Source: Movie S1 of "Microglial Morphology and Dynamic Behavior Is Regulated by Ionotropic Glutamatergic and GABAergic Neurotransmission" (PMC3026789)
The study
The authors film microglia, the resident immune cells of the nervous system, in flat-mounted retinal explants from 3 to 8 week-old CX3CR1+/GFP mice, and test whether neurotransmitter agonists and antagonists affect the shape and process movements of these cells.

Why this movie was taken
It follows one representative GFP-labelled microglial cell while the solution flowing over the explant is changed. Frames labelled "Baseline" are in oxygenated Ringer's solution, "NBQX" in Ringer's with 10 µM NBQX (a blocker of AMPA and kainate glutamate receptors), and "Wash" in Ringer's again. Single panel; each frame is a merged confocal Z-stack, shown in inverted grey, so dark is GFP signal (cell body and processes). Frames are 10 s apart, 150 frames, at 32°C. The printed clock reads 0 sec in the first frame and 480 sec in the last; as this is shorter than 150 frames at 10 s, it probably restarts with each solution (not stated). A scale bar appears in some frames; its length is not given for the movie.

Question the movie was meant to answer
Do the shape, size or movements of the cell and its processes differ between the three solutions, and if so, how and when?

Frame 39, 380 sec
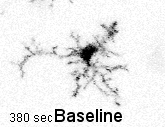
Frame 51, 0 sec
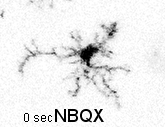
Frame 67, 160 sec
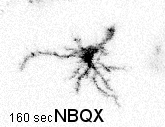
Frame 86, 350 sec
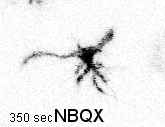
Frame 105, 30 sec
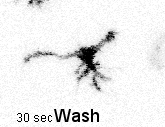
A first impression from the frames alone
The arbor changes from beaded, independently moving twigs to smooth filled branches, apparently cell-wide and within tens of seconds. Seen: in Ringer's and up to NBQX 90-130 sec, branches look broken or beaded and neighbouring tips act independently. By NBQX 160-180 sec the lower branches run as continuous, darker, smoother processes into the soma, the long process is smooth, and the clump has become a club. Inference: branches that acted independently change character together, which suggests a cell-wide switch (for example membrane potential, calcium, cortical contractility or volume) rather than independent twig losses. A drug front crossing the field, a focus shift, or the wide spacing of the sheet frames could also make the change look synchronous.

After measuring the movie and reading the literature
Microglia lose side twigs, leaving smoother branches
In both cells filmed under a glutamate blocker alone, the immune cell's fine side twigs were lost along all of its branches within a few minutes, leaving smoother and in some cases thicker branches, as a staggered shared retraction and not a sudden switch.

A retinal microglial cell normally carries many fine moving twigs. The first reader saw these give way, after NBQX arrived, to smooth filled branches, and proposed a switch of the whole cell within tens of seconds.

The tests that would show such a switch came out against it or cannot be run here. Branches in this movie reach half of their loss between 74 and 196 s after the label, each taking about 3 minutes; once each branch's own slow course is removed, they share no more fast variation than in baseline. True beading falls lastingly in only one of three traced branches, and the overall thickening comes late. The cell was shrinking slightly before the drug. Calcium, voltage, ATP and drug arrival were not recorded, so cause and mechanism are untested.

What is seen is a widespread loss of twigs. Frames 58-60 show twigs and bright dots; by frames 66-74 the lower branches are continuous and darker, the long process is smooth and the clump is a club. Skeleton length falls in 6 of 6 branch groups here and in 6 of 6 in S6, the only other movie with NBQX alone, where midpoints lie between 114 and 169 s. I found no sign of a focus jump or repeated frames.

Do the twigs flow back into the trunks? Only in part. In the two lower groups of this cell, summed GFP is kept while over half the skeleton goes. But S6 loses signal in all six groups. Trunk brightening clearly exceeds a matched baseline control in 5 of 9 surviving trunks, and does not in 4 of 9, including the long process and the club. I therefore withdraw the general claim that cytoplasm is gathered into trunks.

The direction of change fits the drug. In S6, branch points fall from 112 to about 17 and climb to 88 when ATP is added with NBQX still present. In 4 of 4 movies without NBQX alone, cells become thinner and more branched, although total signal drifts down in all six movies. This favours a sustaining cue lost with NBQX; the paper argues for ATP, since microglia gave no current to AMPA or glutamate and suramin neutralised AMPA's effect. An internal step is possible, for depolarised brain microglia retract reversibly in about 10 minutes (PMC5783715).

The paper reports the rapid loss at 1-3 minutes and pictures both smooth cells (Figs 2A, 7B). What is left is the timing between branches and partial filling of trunks, in two cells: a small addition to a published effect.

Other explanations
1. Cell-wide internal step (voltage, calcium, cAMP, contractility): about 35% as a link between cue and retraction, about 5-10% as an abrupt trigger. For: all 12 groups change in one direction; depolarised brain microglia retract reversibly in about 10 min. Against: staggered, 3 min per branch; no current to AMPA or glutamate puffs, n = 3-4 cells. Untested by GFP. 
2. Drug front across the field: about 15% for branch order. For: S1 clump at upper right leads, lower branches lag. Against: spread in S6 is only 54 s and the cell is tens of micrometres wide. No tracer. 
3. Focus or display: under 5%. Merged stacks, no rise in sharpness of neighbour or soma, authors chose cells fully inside the stack. 
4. Run-down or bleaching: about 10% as a contributor. For: baseline already shrank 8%; total signal drifts down in all six movies; S6 total does not recover with ATP (317k to 279k) though branches do. Against as main cause: S6 reversal, and opposite shape change in 4 of 4 other movies despite the same drift. 
5. Swelling: about 10%. For: width rises. Against: no branch group gains more than about 7% of total GFP; volume itself was not measured.

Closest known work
Nearest: PMC3026789 (source, opened): same cells, same loss of arbor at 1-3 min, pictured smooth. Left as new: timing between branches (12 groups, 2 cells) and filling beyond control in 5 of 9 trunks. 
PMC5783715 (Madry 2018, opened, passages read): THIK-1 block or raised potassium depolarises brain microglia, which retract and survey less, in about 10 min and reversibly. Same kind of fast reversible loss of ramification; differs in tissue, stimulus and in having voltage evidence; no per-branch timing seen in the passages read. 
PMC7798195 (search abstract only, not opened): optogenetic depolarisation has little effect on baseline motility. 
Bernier 2019 on cAMP and filopodia: memory only, searched for and not found; it could already cover the distinction between twigs and trunks.

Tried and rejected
Claim that cytoplasm is conserved and gathered into trunks in general: rejected; total kept within 10% in only 3 of 12 groups and 0 of 6 in S6, and 4 of 9 trunks gain no more, or little more, than the baseline control. 
Loss of beading in general: rejected, 1 of 3 traced branches. 
Abrupt synchronous switch: rejected; pairwise rate correlation rose 0.01 to 0.17 in S1 and 0.37 to 0.44 in S6, but none remained after each branch's own slow course was removed. 
Fragment counts, perimeter ratios and angular sectors gave poor or unstable fits; in a check, one of 11 sectors in S1 (270 degrees) and one of 12 in S6 (210 degrees) gained area; branch regions replaced sectors. 
Searches found no earlier report of reversible smooth filled branches in microglia; the index lacks some key papers.

